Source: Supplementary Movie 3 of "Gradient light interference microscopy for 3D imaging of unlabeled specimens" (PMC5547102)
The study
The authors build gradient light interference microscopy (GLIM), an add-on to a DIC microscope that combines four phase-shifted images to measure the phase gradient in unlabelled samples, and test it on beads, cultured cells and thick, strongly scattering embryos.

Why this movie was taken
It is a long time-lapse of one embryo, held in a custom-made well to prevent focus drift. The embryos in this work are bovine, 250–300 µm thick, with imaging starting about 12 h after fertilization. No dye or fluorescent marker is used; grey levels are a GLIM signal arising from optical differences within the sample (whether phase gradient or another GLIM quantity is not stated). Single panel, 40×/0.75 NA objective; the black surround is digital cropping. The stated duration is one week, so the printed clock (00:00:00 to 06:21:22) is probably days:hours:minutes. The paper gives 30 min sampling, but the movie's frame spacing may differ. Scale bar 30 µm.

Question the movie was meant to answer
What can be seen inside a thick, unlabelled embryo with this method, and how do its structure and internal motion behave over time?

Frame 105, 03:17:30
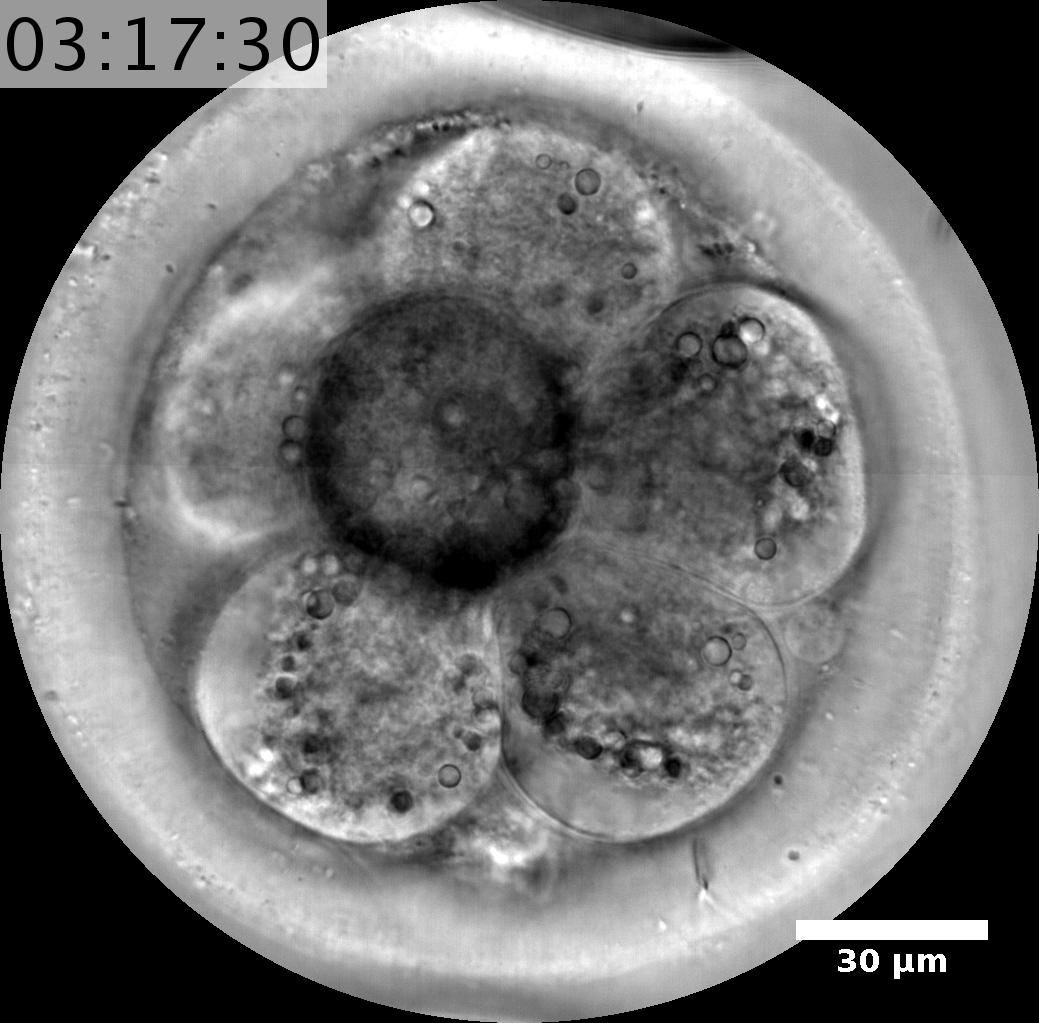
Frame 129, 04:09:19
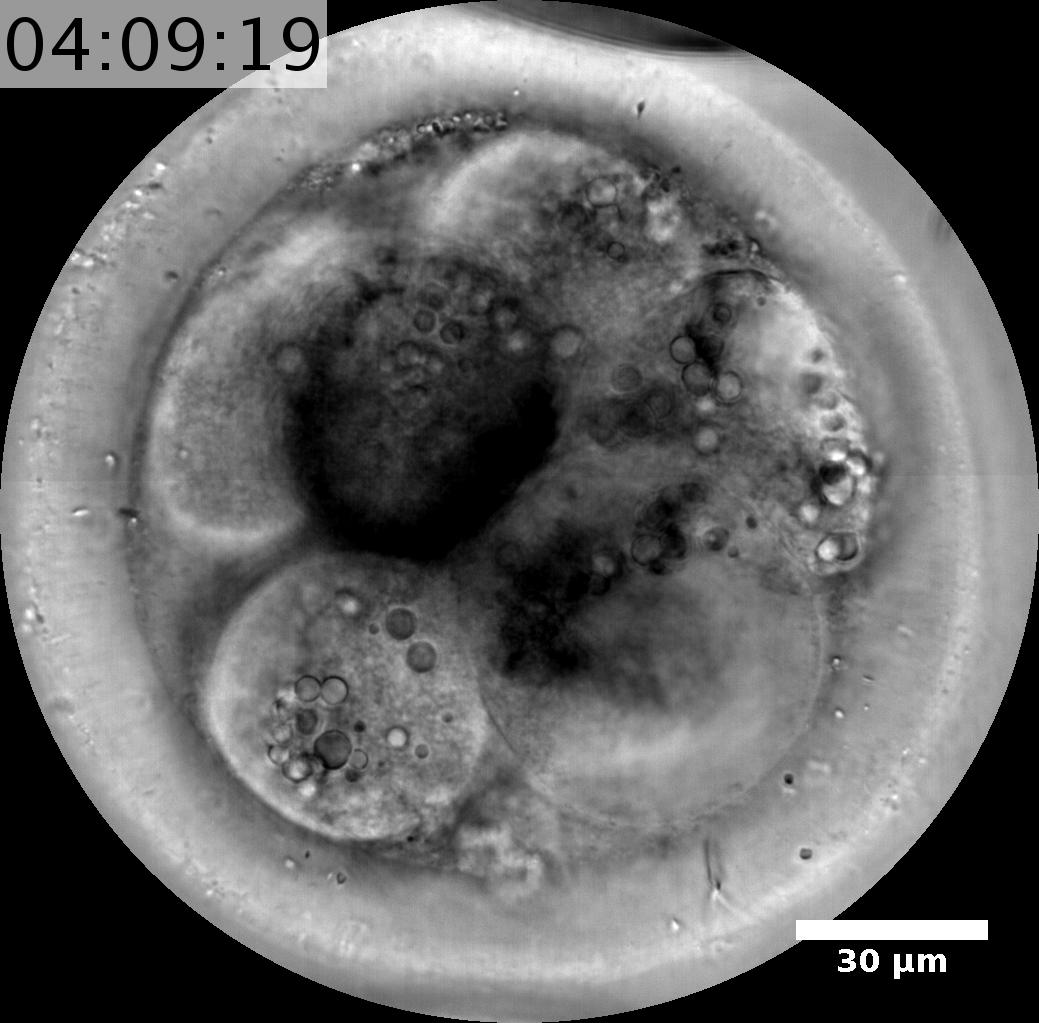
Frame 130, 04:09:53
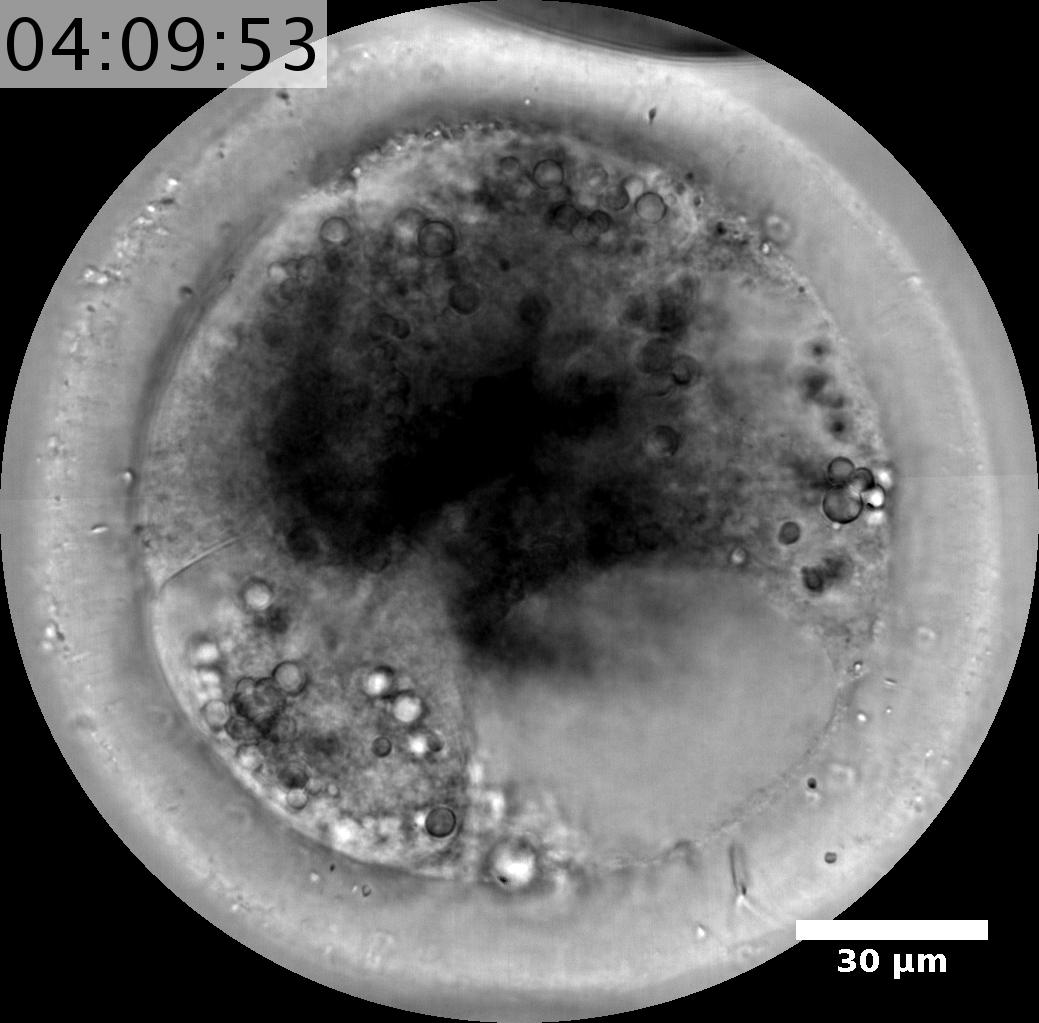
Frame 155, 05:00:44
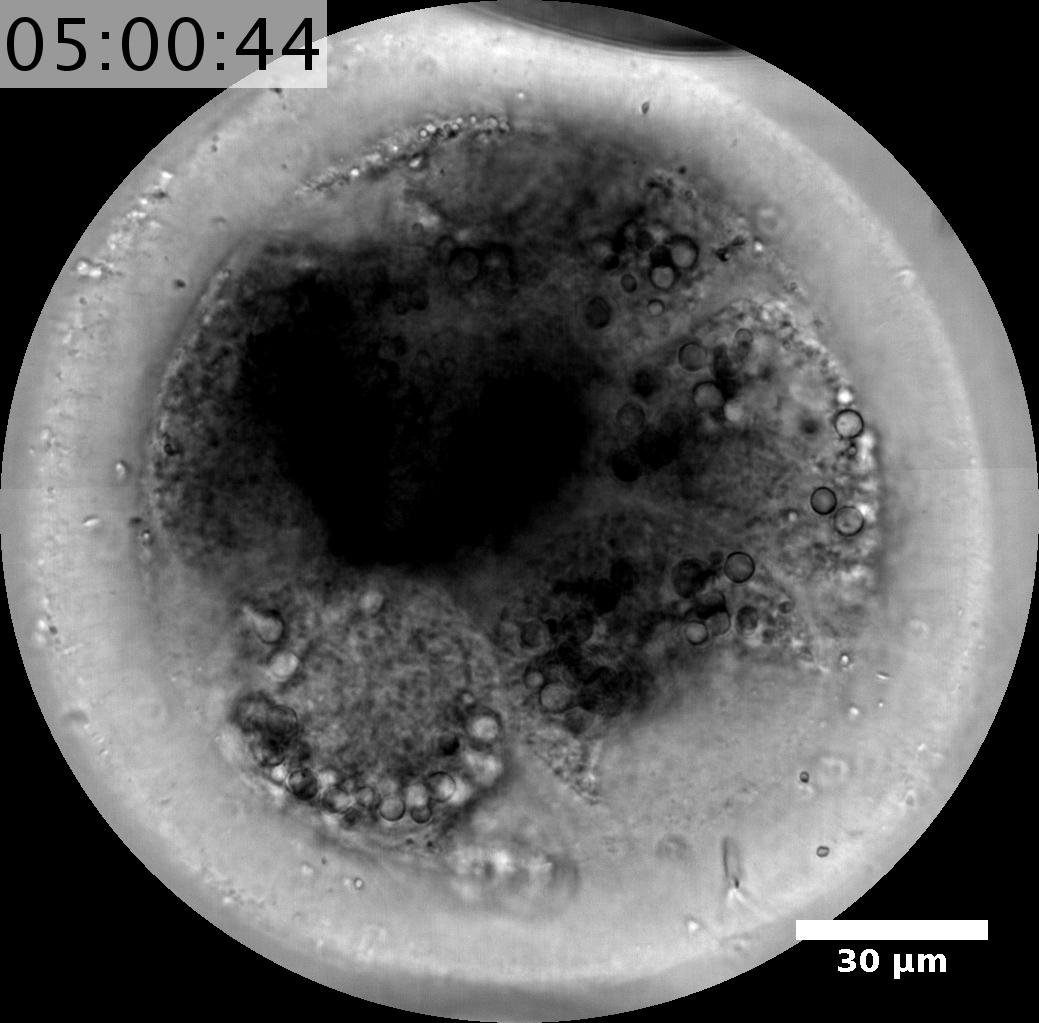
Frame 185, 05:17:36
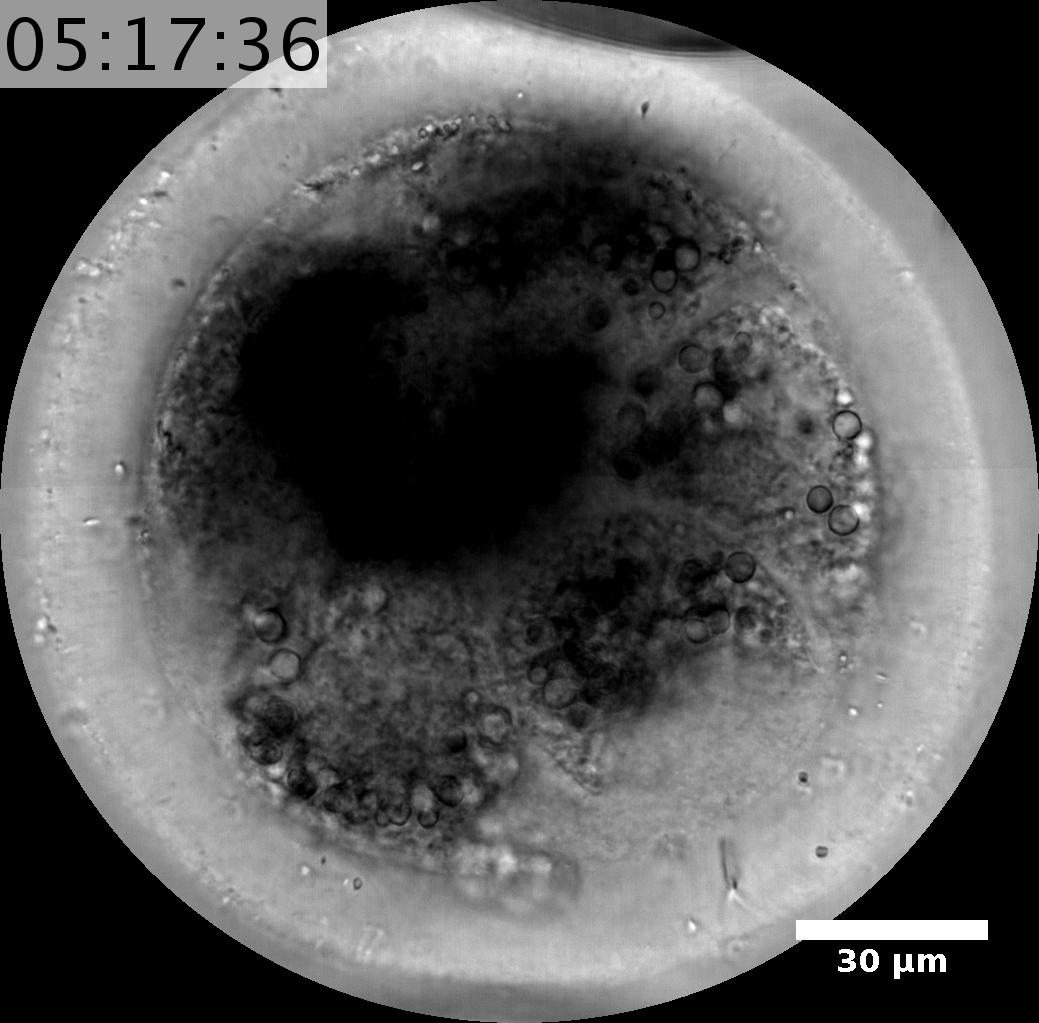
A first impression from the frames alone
Droplet motion stops hours before each blastomere loses its rim. Seen: droplets in the right and lower-right cells become nearly fixed around 04:03:50-04:06:30, and the rims go at 04:09:19. Those in the top and lower-left cells still shift around 04:12:08, are almost fixed by about 04:18:33, and the rims go at 04:21:55 and 04:22:29. The same order therefore appears in four cells at two separate times, while neighbouring cells still moved. Known: organelle movement needs ATP, motors and a fluid cytoplasm. Inference: internal motion may be a label-free early warning of the death of single blastomeres, and the limiting event may be energy loss or cytoplasmic gelling rather than membrane rupture.

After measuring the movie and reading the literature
Blastomeres slow inside hours before they burst
In one arrested cow embryo, the fat droplets in four of four clearly seen cells slowed strongly about 3.5 to 5.5 hours before those cells burst, but the cause is untested and one movie cannot show that slowing predicts death.

What cannot be tested comes first: no dye reports ATP, mitochondria or permeability, sampling is 34 minutes, and only this embryo lyses in the movies I opened. Cause and predictive value stay open.

The order itself is seen. This embryo stops cleaving and, late on day 4, its cells lyse in three groups: right with lower right at frame 129, left with centre at 141-142, top and lower left at 150-151. Lysis is a one-frame loss of rim or brightness.

I registered each cell to itself between consecutive frames and measured how much of its droplet pattern survived. Moving cells keep about 0.1-0.4. The right and lower-right cells rise from about frame 120 to 0.73-0.85 at frames 124-128, then lyse, while the top and lower-left cells stay below 0.3 in the same frames. That contrast excludes a whole-field display or focus cause, but it exists for two cells only. The top and lower-left cells later reach 0.85-0.96 at frames 145-149 and lyse. Patch movement falls to 0.1-0.4 um per frame. So 4 of 4 sharp cells slow first, by about 3.4 to 5.5 h; 'stops' fits two of them, 'slows strongly' the other two.

Several results go against an early-warning reading. The blurred centre cell was quiet at frames 113-128, hours before its lysis at 141-142, and the left cell had a partly reversed quiet spell. The lower-right cell briefly reached 0.60 at frame 101 and moved again. Four cells slowed together at 135-140 yet lysed at two times. The last two became nearly still only after neighbours had lysed. Clear caps and larger droplets appeared in the right-hand cells while motion was normal. In Movie 4, surviving cells reach 0.8.

On mechanism, separated droplets move too little for free diffusion in watery fluid (my estimate), so confinement is likely; energy loss, gelling and an unseen leak are not separated. Organelle failure before rupture is known in macrophages, and non-apoptotic blastomere death in bovine embryos.

The source paper already says transport halts at death, offers viscosity or motors, and proposes motion as a predictor. Only the order within single cells is left as new. Its Figure 4 upper embryo looks like this one, and its plotted decline starts near 118 h, when the last scored cells lyse; if the match holds, that curve mostly follows lysis. The finding is real, largely anticipated, and rests on four cells of one embryo.

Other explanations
Probabilities overlap because several may act together.
1. Optical or registration artefact: against, moving and still cells in one frame, and the measure reads both low and high. ~5%. Local defocus remains possible for L and C.
2. Leak first: an unseen permeability rise precedes visible rim loss. For: earlier clearing; in pyroptotic macrophages pores, swelling and mitochondrial failure precede rupture. Against: nothing measured here. ~35%.
3. Droplets settle or float to rest in a thinned cytoplasm. For: clear caps, crowding at edges. Against: separated droplets inside R and LL also stop. ~15%.
4. Whole-dish decline. For: T, LL, L and C slow together at 135-140 yet lyse at 141 or 150-151. Against: R and LR slow alone. ~30% as contributor.
5. Domino effect: lysis at 129 and 141-142 harms remaining cells. For: LL jumps to stillness three frames after 142. Against: cause untested, and slowing of L, C and T was under way before 142. ~25% as contributor.

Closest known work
Nearest, opened: PMC5547102 (source). Same: bovine embryo, motion halts around death over hours, viscosity or motors, use as predictor. Left as new: order of slowing and visible lysis in single cells, 4 cells of 1 embryo.
PMC3141016 (opened, passages): early bovine blastomeres often arrest and die non-apoptotically; fixed samples, no motion.
PMC6294780 (opened, part): in pyroptotic macrophages mitochondrial depolarisation comes ~20 min before rupture; other cell and time scale; keyword search found no droplet-motion result.
PMC3466136 (opened, passages): lace plant, organelle aggregates stop moving after tonoplast rupture and before plasma membrane collapse (~20 min); similar order, plant cell.
PMC6857596 (search abstract only): starved fission yeast cytoplasm solidifies reversibly.
PMC8005914, PMC10853550, PMC7562924 (search abstracts only): label-free intracellular motion as a tissue or drug-response readout.

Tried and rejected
Display scaling and frame repeats: brightness steps exist at 127 and 151 but do not produce the stillness; no identical frames seen in 111-165. Drift: removed by per-cell registration; frames 129-134, 142-144 and 150 are mechanically disturbed and not used. Still spells before division: at lag 2 (about 33 min, longer across clock gaps) in frames 27-72 three fixed windows gave 0.05-0.49, no high spell, though windows cross cell borders and fixed windows lower the values. Low-texture area as a measure of clearing: uninformative before lysis, so clear caps are judged by eye. Abrupt stop in all cells: rejected, R and LR slow over hours; only LL looks abrupt and its onset is masked at 142.

